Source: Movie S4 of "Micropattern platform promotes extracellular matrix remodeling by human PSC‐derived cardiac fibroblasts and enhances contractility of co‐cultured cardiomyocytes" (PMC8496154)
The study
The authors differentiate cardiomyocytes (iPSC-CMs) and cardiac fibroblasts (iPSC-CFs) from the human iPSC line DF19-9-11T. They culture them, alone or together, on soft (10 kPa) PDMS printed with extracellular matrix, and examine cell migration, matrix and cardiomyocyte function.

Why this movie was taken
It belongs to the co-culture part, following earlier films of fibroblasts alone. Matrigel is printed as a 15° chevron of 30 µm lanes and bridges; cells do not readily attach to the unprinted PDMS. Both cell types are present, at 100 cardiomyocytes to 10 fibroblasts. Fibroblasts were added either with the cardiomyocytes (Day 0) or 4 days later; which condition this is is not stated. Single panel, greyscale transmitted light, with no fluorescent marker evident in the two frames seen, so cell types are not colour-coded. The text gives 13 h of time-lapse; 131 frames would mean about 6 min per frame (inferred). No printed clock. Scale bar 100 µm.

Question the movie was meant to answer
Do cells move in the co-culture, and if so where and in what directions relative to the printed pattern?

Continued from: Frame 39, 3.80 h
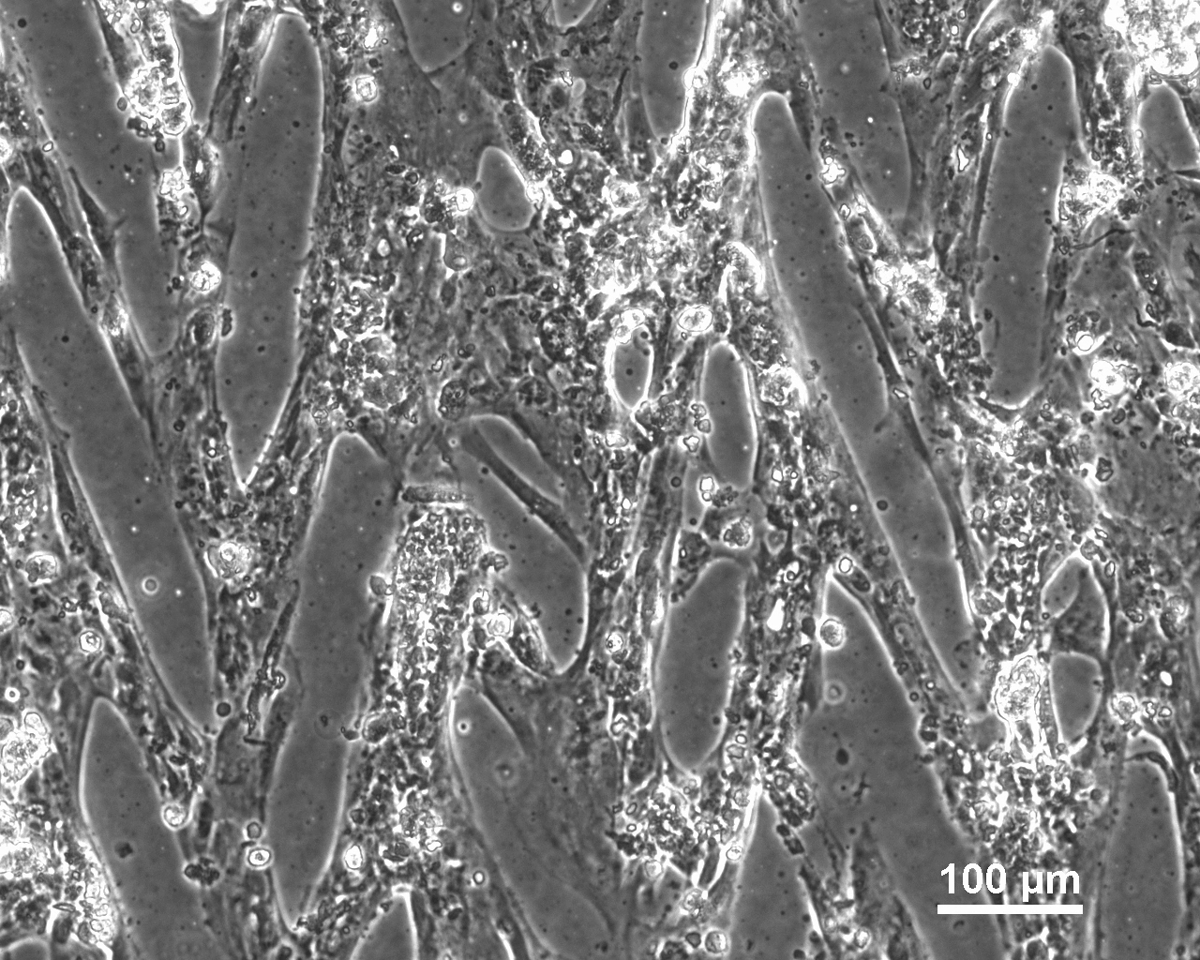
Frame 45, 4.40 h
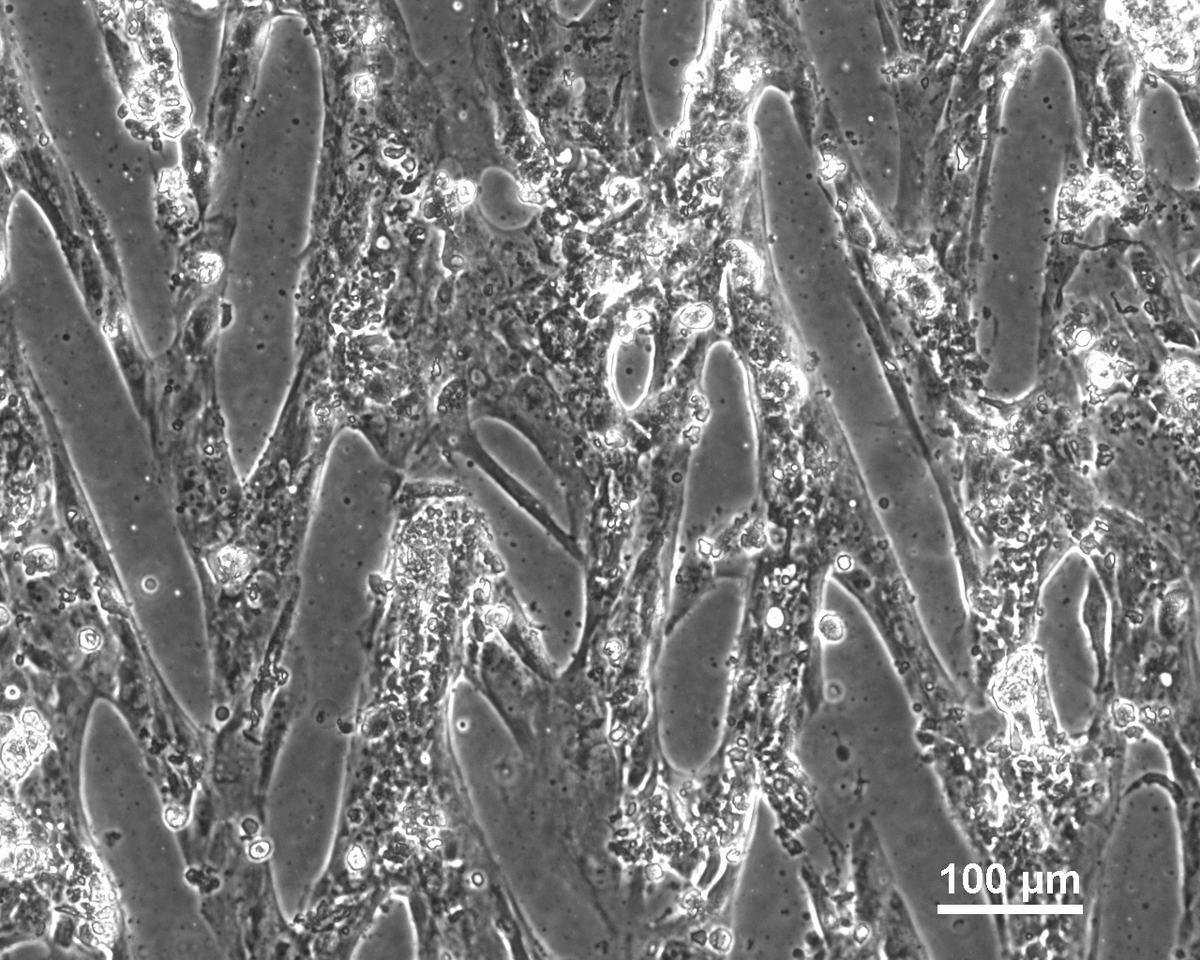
Tension is winning over cell advance again: bridges fail quickly and shrink to straight cables, while closure stays slow. Right of centre, the bridge that had been broadening lost ground abruptly. Between 3.80 and 3.90 h its upper margin shifted by roughly 25–40 µm as cellular material cleared from the oval's lower left, so the broadening was transient. Bright, rounded bodies moved with the remaining bridge. The step did not reverse in later frames, so it is not a beat, and it fits lost adhesion and recoil better than crawling.

In the lower-right oval, the dividing band lost its left-hand hold by 4.10 h and gathered as a wavy strand along the right flank, rejoining the two openings. The oblique strand on the central curved island thinned into a taut cable and the gap behind it lengthened, supporting actomyosin shortening between end anchors.

By contrast, cells closed the small upper oval gradually from its top, by roughly 15 µm. Most mounds stayed anchored.

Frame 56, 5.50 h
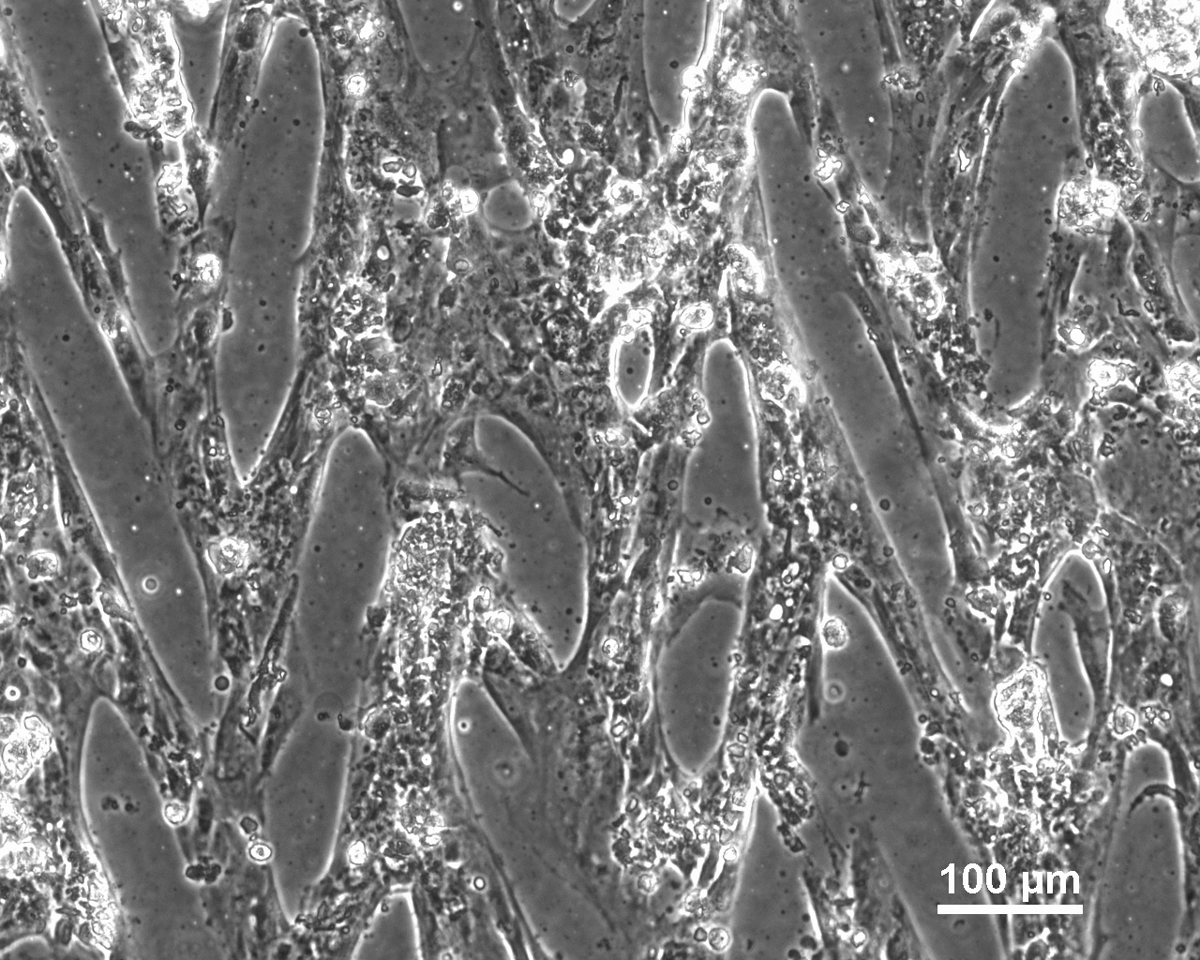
Stored tension is released in one place while cells spread across gaps in others. On the central curved island, the taut cable let go by 4.60 h and shrank toward the upper left margin, merging the openings on either side. That fits a failed end anchor, as expected of a cable under actomyosin tension. Only a thin process remains there.

On the long island, a cell spread from the lower right flank across the PDMS, reaching the opposite lane by about 5.20 h. The main opening now ends bluntly above this sheet, with only a narrow slit left below. Higher up, the slender cell fanned out a thin lamella that persisted from about 4.80 to 5.50 h. Sheets over PDMS can therefore last, perhaps on cell-deposited matrix.

Right of centre, cells widened the bridge again, and a smooth-edged, lamella-like rim advanced over the island below. In the lower-right oval, the wavy strand gathered into a compact body around 4.80–5.00 h, then elongated down the right flank: recoil followed by respreading. The lanes are caught contracted at 5.50 h. Most mounds and the chevron persist.

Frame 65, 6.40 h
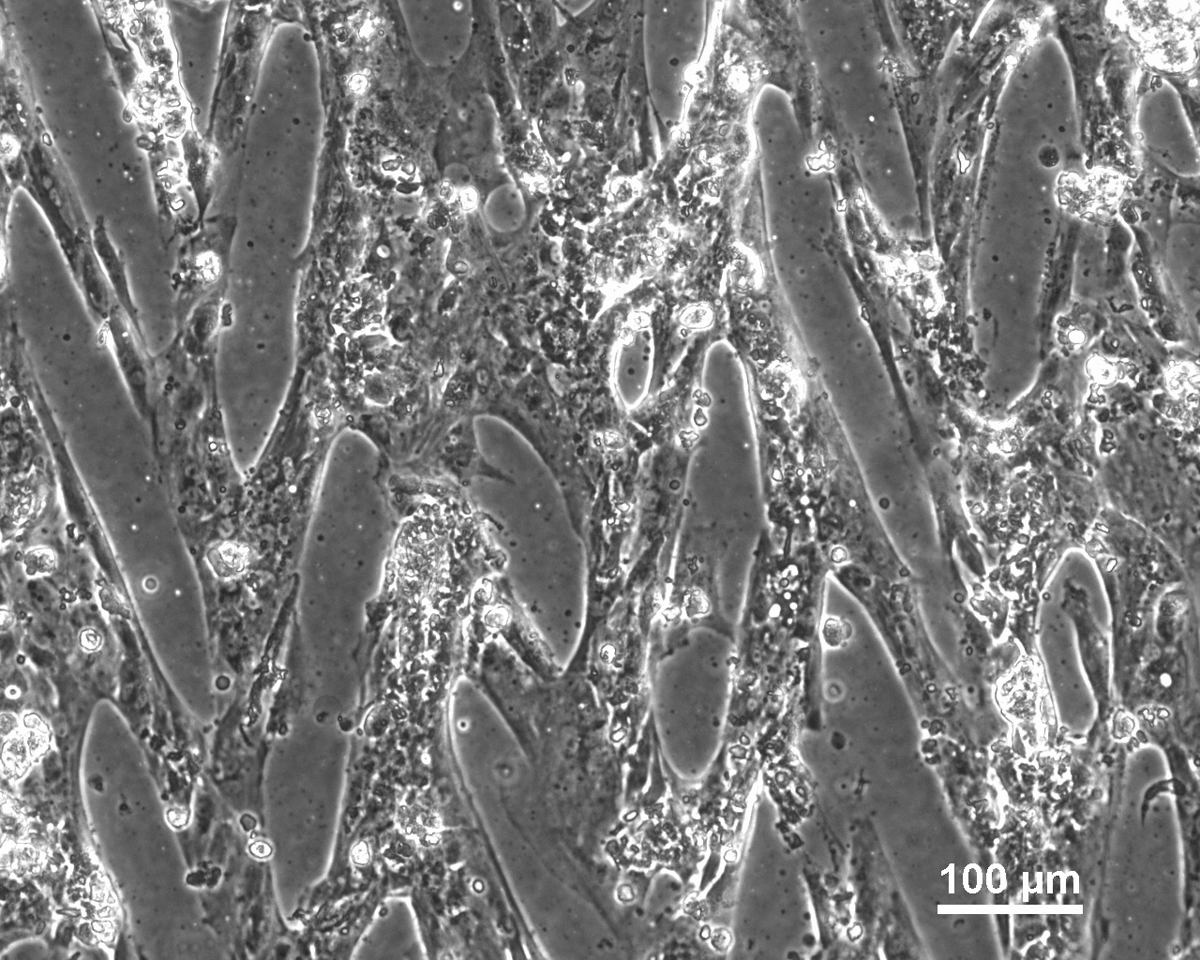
Weakly held contacts are giving way again, and one edge cell withdraws its trailing end as it moves. Along the long island, the slender cell continued slowly up the lane. Its lower end had thinned and drawn in by 6.40 h, and a small lens-shaped slit opened in the lane near where it had lain. This fits a polarised cell contracting its rear as adhesions release; fibroblast identity remains a guess. Its upper lamella is no longer distinct, but the sheet across the island's lower third still spans the PDMS.

Right of centre, the bridge lost much of its hold on the right lane, mainly after about 6.10 h: its right-hand bright body was drawn roughly 20 µm toward the left one, and a wedge opened behind it, leaving a fine arched boundary below. Between 6.20 and 6.40 h, the island right of the long island's upper end also lengthened by roughly 20–25 µm. At lower right, the arched strand's left end came free by about 5.70 h and curled inward, as expected of a tensed strand, or a loose fibre, losing an anchor. On the curved island, the cable remnant shortened further. The lanes twitched at 5.80 h. Most mounds and the chevron persist.

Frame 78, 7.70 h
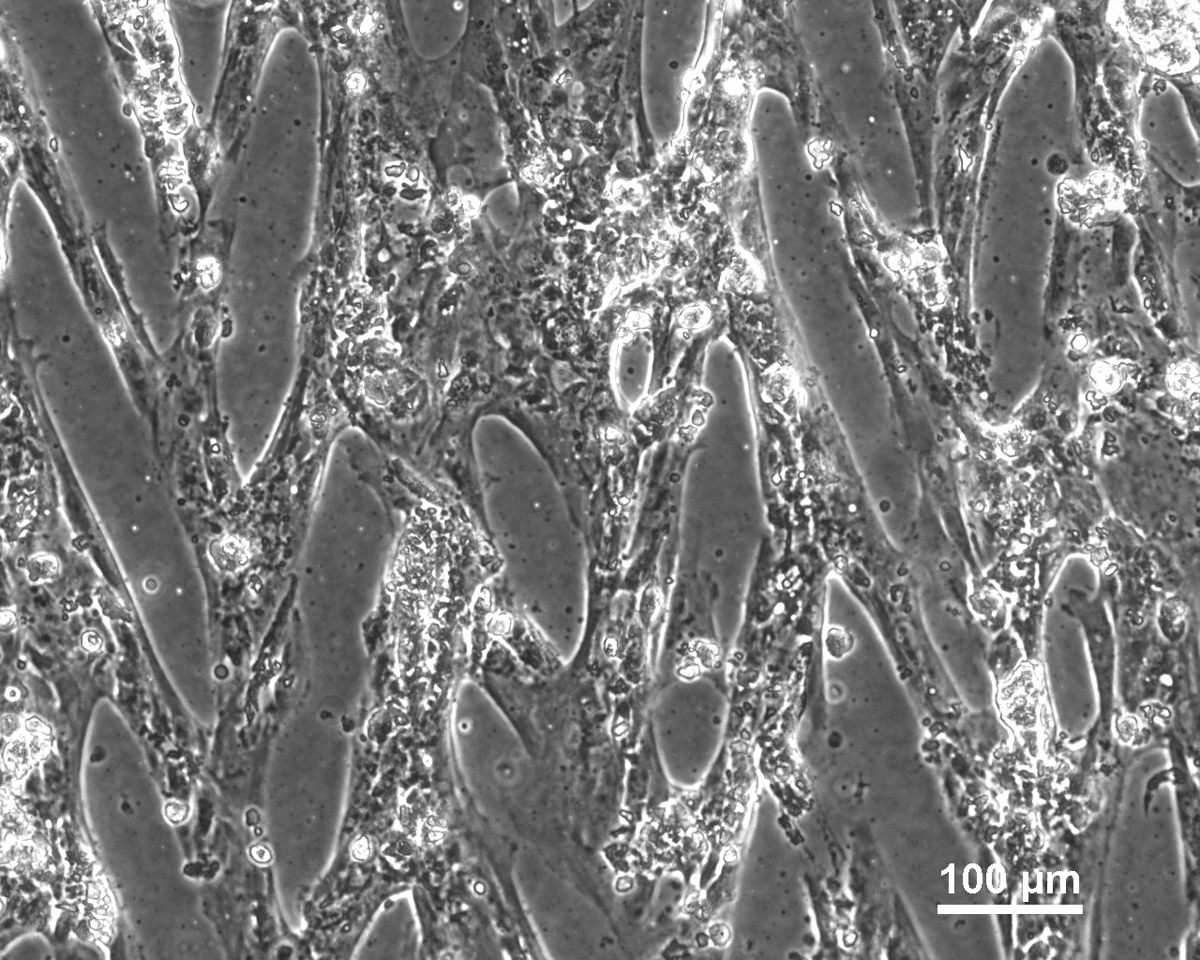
Cells are gaining ground again, thickening links over the PDMS that tension had left thin. On the long island, the sheet that had spanned the lower third since about 5.20 h broadened from about 7.00 h. By 7.70 h it formed a wide bridge, leaving a tapered tip above and a separate gap below. Its gradual growth fits lamellar spreading better than recoil. The slender cell's dark body broadened and seemed to extend back down the lane, so the upward travel I described was not persistent. It may supply part of the bridge, though a neighbour at the lower flank could too.

Right of centre, the arched boundary and its bright bodies moved down together by roughly 35 µm, mostly after 6.80 h, shortening the oval below while the opening above extended. This looks like a bridge being relocated, carrying rounded cells or debris passively.

On the curved island, the cable remnant was absorbed into a smooth margin, and the strap above the granular cluster tilted obliquely. The network is caught contracted at 6.60 and 7.70 h, with the same lane-parallel pattern as at 0.70 h. Most mounds and the chevron persist.

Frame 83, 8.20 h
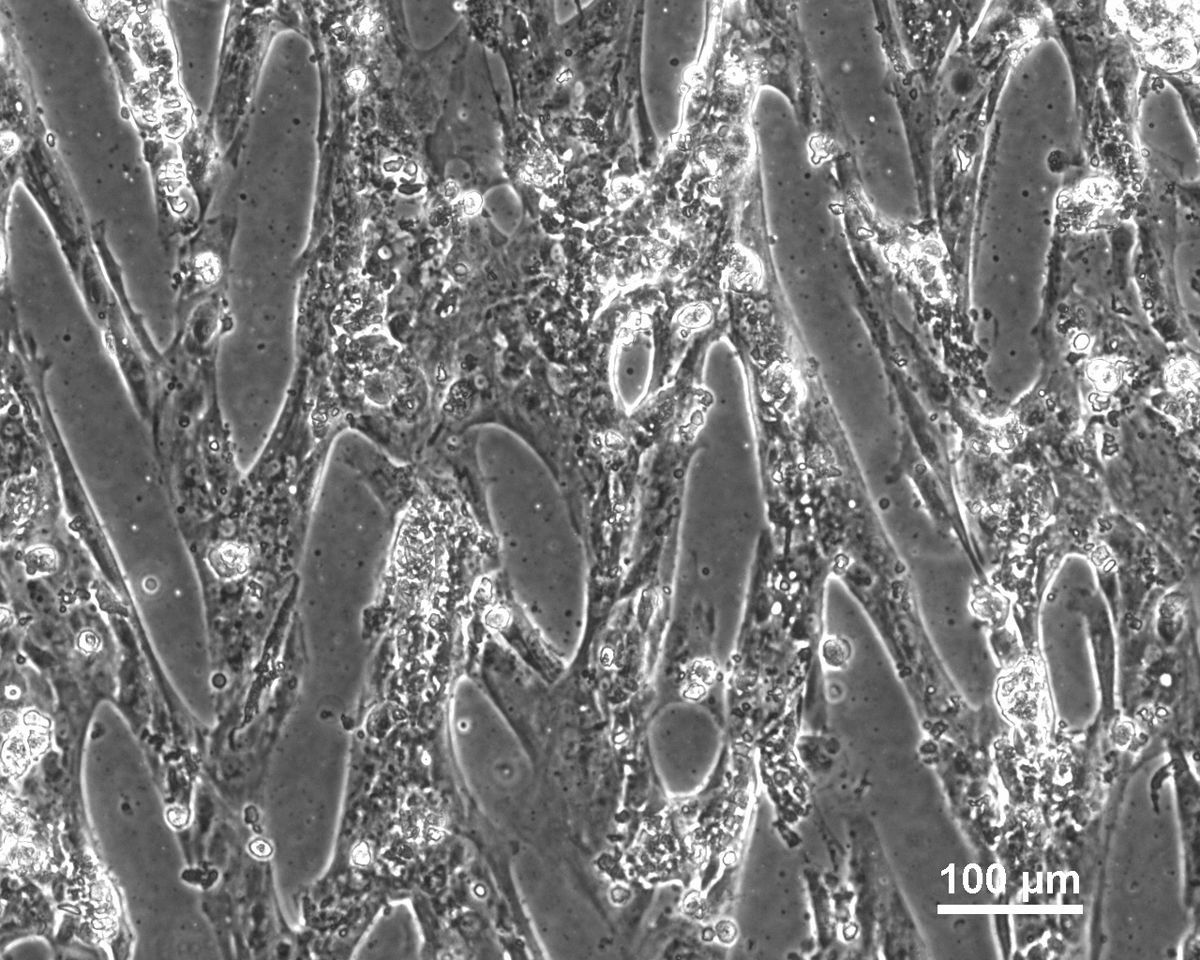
The slender cell on the long island's right flank is contracting back to its lane, and the bridge it probably supplied is failing with it. A notch opened at that flank by 7.90 h. By 8.00–8.10 h the cell had drawn into a compact spindle, its thin, straight tail still reaching the bright rounded body down the lane, and the tapered tip above was gone. Collapse within about 0.2 h, after slower spreading, fits lost adhesion followed by actomyosin contraction. The coincident shortening supports this cell as a source of the bridge; the fine arc still crossing the opening is perhaps a residual lamella or sheet edge. The broad bridge I described was therefore transient.

Right of centre, the relocated bridge and its bright bodies crept down roughly another 10–15 µm, and the opening below rounded, as expected of a margin under tension. On the lower-right oval's right flank, the curved cell narrowed to a thinner strand. Most mounds and the chevron persist.

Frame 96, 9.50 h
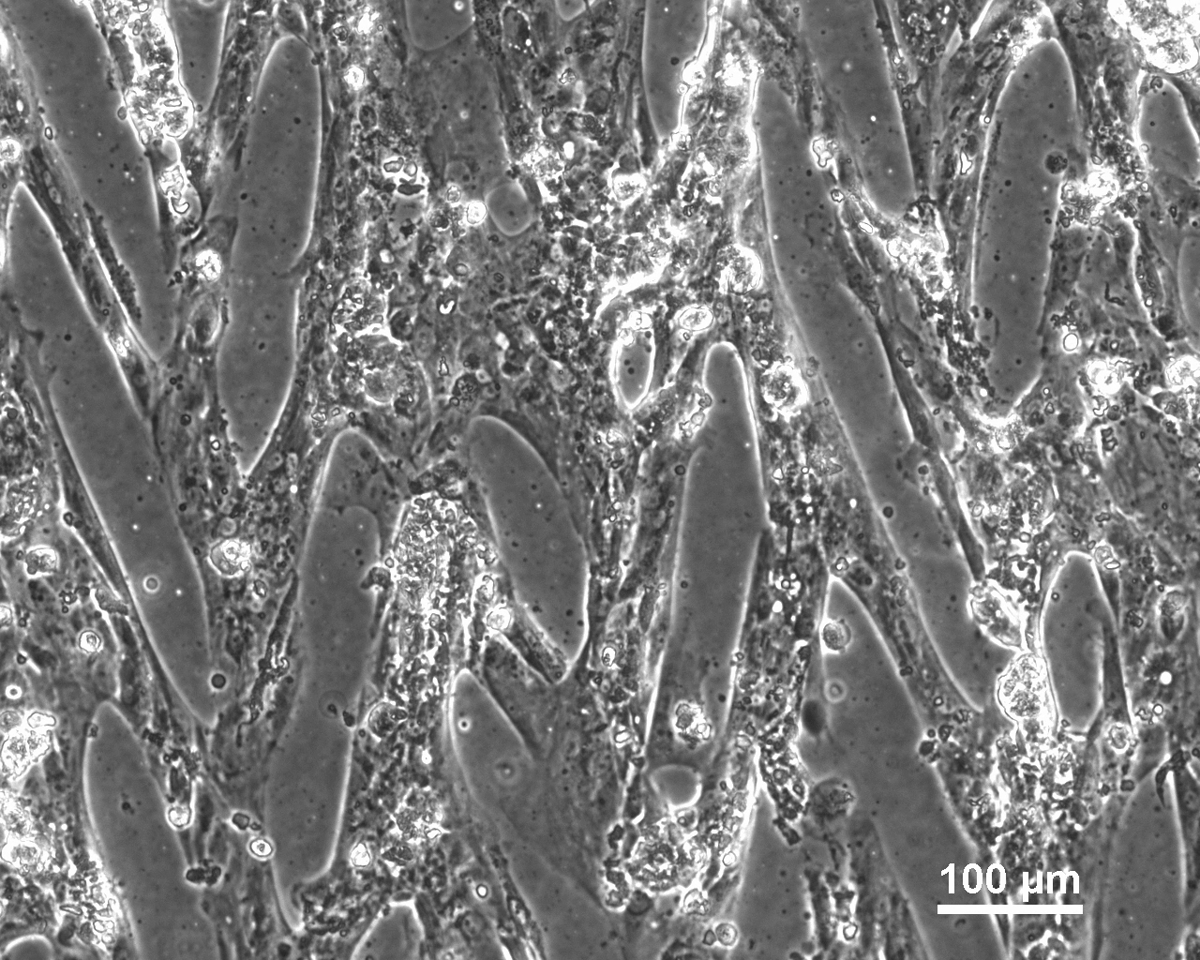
On the long island's right flank, one cell alternates between exploring and contracting. By 8.40–8.60 h it had spread a sheet over the PDMS; this became patchy around 8.80 h, refanned at 9.10 h and collapsed at 9.20–9.30 h, when the cell stood out as a granular body lying between two darker spindles. So at least three cells probably share this flank. By 9.50 h a small ruffle had returned. Repeated protrusion and collapse within about an hour fits lamellipodial probing that rarely wins firm adhesion, so the retraction at 8.20 h was one phase of a cycle.

Right of centre, the bridge and its bright bodies kept moving down the lane direction, shrinking the opening below from roughly 65 to 30 µm while the island above lengthened. Such gradual, one-way travel suggests sustained pulling or crawling rather than recoil. A dark cell beside the lower island also shifted about 30 µm downward.

Left of centre, a thin sheet that had been growing from the right shoulder now spans the curved island and covers its tip. In the lower-right oval, the curved strand settled onto the right flank. The lanes twitched at 8.30–8.40 h. Most mounds and the chevron persist.

